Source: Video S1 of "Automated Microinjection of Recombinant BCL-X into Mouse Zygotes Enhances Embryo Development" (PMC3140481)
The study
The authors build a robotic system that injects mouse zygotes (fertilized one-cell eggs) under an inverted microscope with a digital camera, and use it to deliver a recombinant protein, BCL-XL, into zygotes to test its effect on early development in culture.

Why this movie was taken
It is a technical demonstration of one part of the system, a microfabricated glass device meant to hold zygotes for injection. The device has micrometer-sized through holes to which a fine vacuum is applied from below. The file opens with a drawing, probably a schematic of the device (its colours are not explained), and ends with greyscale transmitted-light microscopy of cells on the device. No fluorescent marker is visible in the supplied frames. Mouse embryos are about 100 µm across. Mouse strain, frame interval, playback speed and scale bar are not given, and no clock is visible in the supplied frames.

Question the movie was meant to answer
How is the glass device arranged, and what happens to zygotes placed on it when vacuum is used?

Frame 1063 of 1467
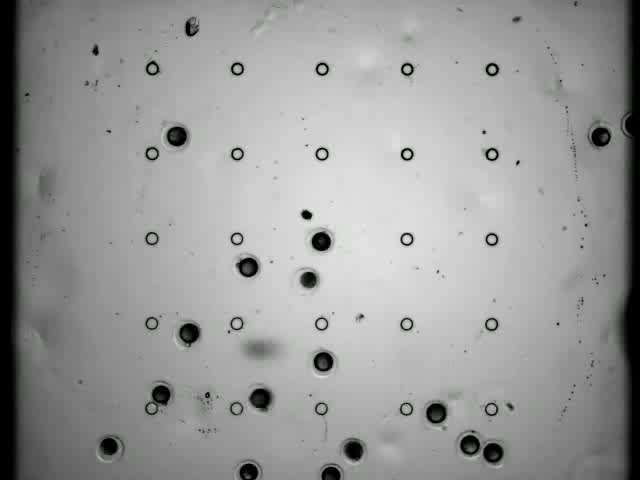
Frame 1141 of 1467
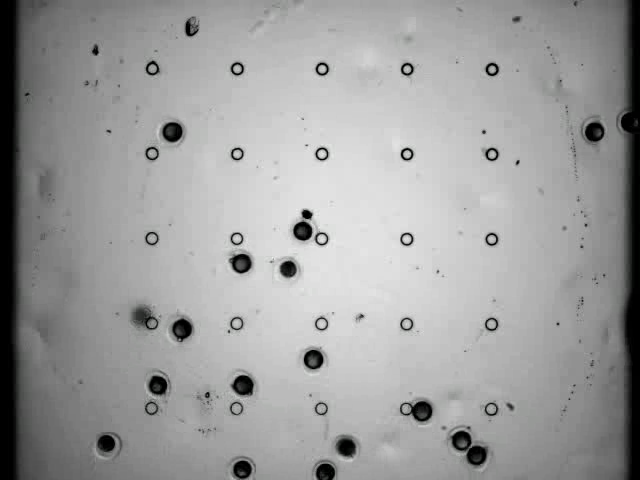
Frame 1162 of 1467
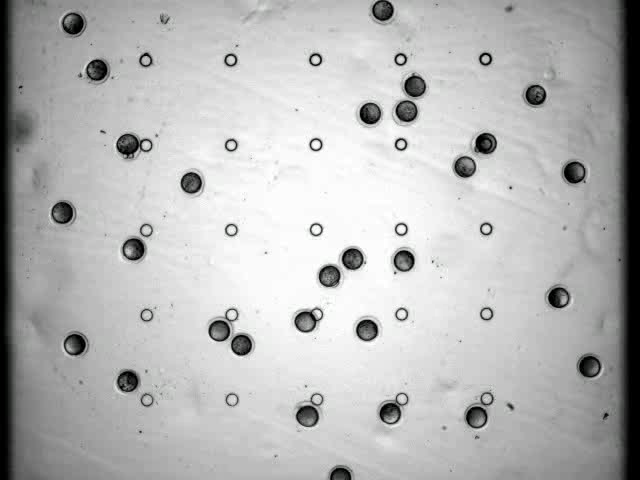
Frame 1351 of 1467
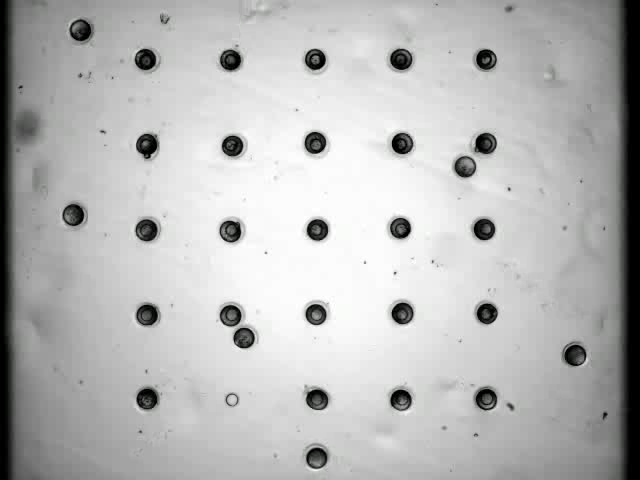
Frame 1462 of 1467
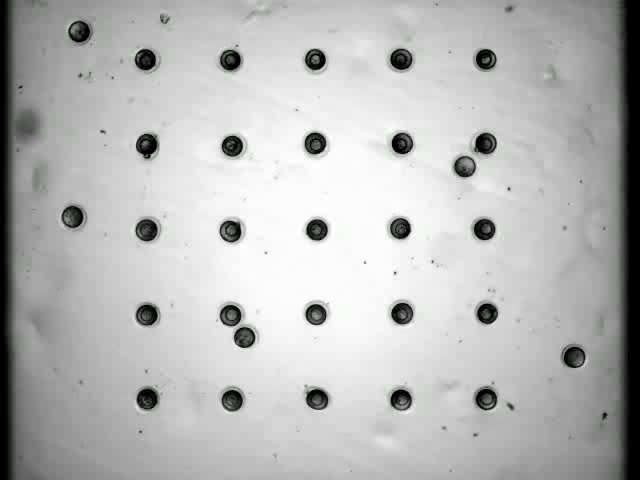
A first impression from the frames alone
Two surplus zygotes stay pinned beside filled seats while more distant zygotes travel to open holes. The fourth-row surplus zygote lies about 165-175 µm from the open fifth-row hole. It stays put while another zygote from about 300 µm away fills that hole. The second-row surplus zygote is a similar distance from the third-row, fifth-column hole, yet a zygote from nearly 290 µm away takes that one. Distances assume the 230 µm hole pitch. Touching a seated neighbour is not enough to explain this, because in the central pair one zygote is seated and its partner still leaves for an open hole. The surplus cells may be held by leakage at an imperfectly sealed seat, by sticking to glass or to the neighbour's zona, or by shielding behind the seated cell. Peripheral creep stops once all seats are filled, which suggests little total leakage, so adhesion or friction deserves consideration. For injection this matters because the surplus cells form doublets that suction did not resolve.

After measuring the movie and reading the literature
Two leftover zygotes are springily held beside neighbours
On a suction plate for mouse zygotes, both of the two leftover zygotes that touch seated neighbours stay put while farther ones fill nearby holes; each shifts by a pixel or two under suction and springs partly back when its nearest hole is plugged, so flow reaches them and something springy, possibly the neighbour, holds them.

What holds the cells is untested: no tracer, vacuum-release or coated-surface test exists in these files. The claim covers two zygotes in one clip.

The device pulls zygotes onto 25 holes. At the end two surplus zygotes remain against seated neighbours. Both (2 of 2) were nearer to a late-filling hole than the zygote that finally took it: A at 64 px from r5c2, filled from 133 px; B at 66 px from r3c5, filled from 104 px. At similar distance from an open hole they move under 0.02 px/frame, whereas 7 other zygotes move 0.5-5.7, each with few samples. Micrometre values depend on an uncertain pitch.

The cells are not inert. A creeps 2.3 px around its neighbour and springs back 0.84 px in the step when r5c2 is plugged. B reverses when r2c4 fills, creeps 1.2 px and springs back 0.42 px when r3c5 is plugged. So 2 of 2 nearest-hole captures give a recoil, about 36% of the creep each. Seated neighbours show none, the steps are off codec refresh frames, and block matching agrees. Flow therefore reaches both cells, which rejects shielding.

Something with elastic give resists. When r5c2 was the only open hole, pull on A was about equally tangential and outward, but creep was 0.30 px tangential and 0.01 px outward. The single central partner touching a seated cell slid round it near free speed and left. A and B did not slide although expected tangential pull was similar or larger. A centred leak would not stop sliding, and simple sticking to glass should not choose a direction. Adhesion to the neighbour is the best inference, about 55%.

Evidence against is real. Two of 4 touching pairs separated. Recovery is incomplete, so slip occurs. B's radial shift was inward against the modelled pull. A's displacement tracks modelled flow poorly. A's constant spacing before seating could come from suction by the same hole. Glass contact for B, an off-centre leak, or mixed contact remain open.

The source passages and Figs 1 and S1-S3 do not mention surplus cells; Text S1 was unavailable. Video S2 cannot test it. The nearest opened paper shows tethered bacteria returning when flow drops; the zona is known to be viscoelastic. What is left as new is this recoil in two surplus zygotes, a modest finding: in this clip suction left two doublets on the array.

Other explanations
1. Sticking or friction on glass, about 20% as main holder. Elastic pre-sliding can recoil and slip explains incomplete recovery. Against: isotropic stiction should yield along the pull, not only tangentially. A moved about 8 px earlier, so was not stuck then; B never moved more than about 1 px, so glass is open for B. Combined neighbour and glass contact possible.
2. Leak at the seat, about 15%. Holds radially. Against: a centred leak should allow tangential sliding, and neither cell slides. After all holes fill A drifts 0.11 px inward (slightly for a leak), B 0.11 px outward (against). An off-centre leak, or leak plus friction, is not excluded.
3. Shielding or no flow, under 3%: 2 of 2 recoils refute it.
4. Mechanical blocking, under 3%: open path in the frames.
5. Codec, drift, tracking error, under 2%.
6. Backflow pulse at sealing causing the recoil, about 5%: no consistent kick of other free cells at captures, but no other free cell was that close at 1333 or 1378.

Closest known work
Nearest opened: PMC3683016 (passages): pilus-tethered bacteria extend with flow and return against it when flow drops, fast then slow. Same: partial step-release recoil of a held cell. Different: bacterium, known tether, surface, controlled flow.
PMC7979617 (passages): the oocyte zona is visco- and poroelastic under compression. Same material; no cell-to-cell adhesion in the passages read.
PMC8616069 (passages): traps that catch multiple cells when the flow ratio is too high. Same practical problem, other cause.
PMC6190162 (listing only): PDMS surface that fixes cells for injection.
PMC3140481 (source, passages and figures opened): same movie, does not mention it in what I read.
What is left as new: the partial recoil of 2 surplus zygotes beside filled suction seats. Ten title-and-abstract searches found no report of it; older device papers may lie outside the open collection.

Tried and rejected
Went against or failed to support the reading: displacement versus modelled tangential flow correlates 0.88 (B) but only 0.55 (1/r^2) or 0.04 (1/r^3) for A; radial correlation is -0.04 for B and 0.74 for A with 1/r^2. Spin of the cells is not decisive: A about 7-9 degrees against about 5 degrees of orbit; approach-phase correlations too low. Incomplete recovery, B's inward shift and A's 0.11 px late inward drift. Constant spacing of pair A downgraded because A was close to the same hole.
Also: force not computed (no clock or reliable scale). Earlier clip (805-1141) disturbed by an instrument, not used as control. A check returned nothing and was rerun as a check. In a check the last-window mean for A (-0.021) contains the recoil step.

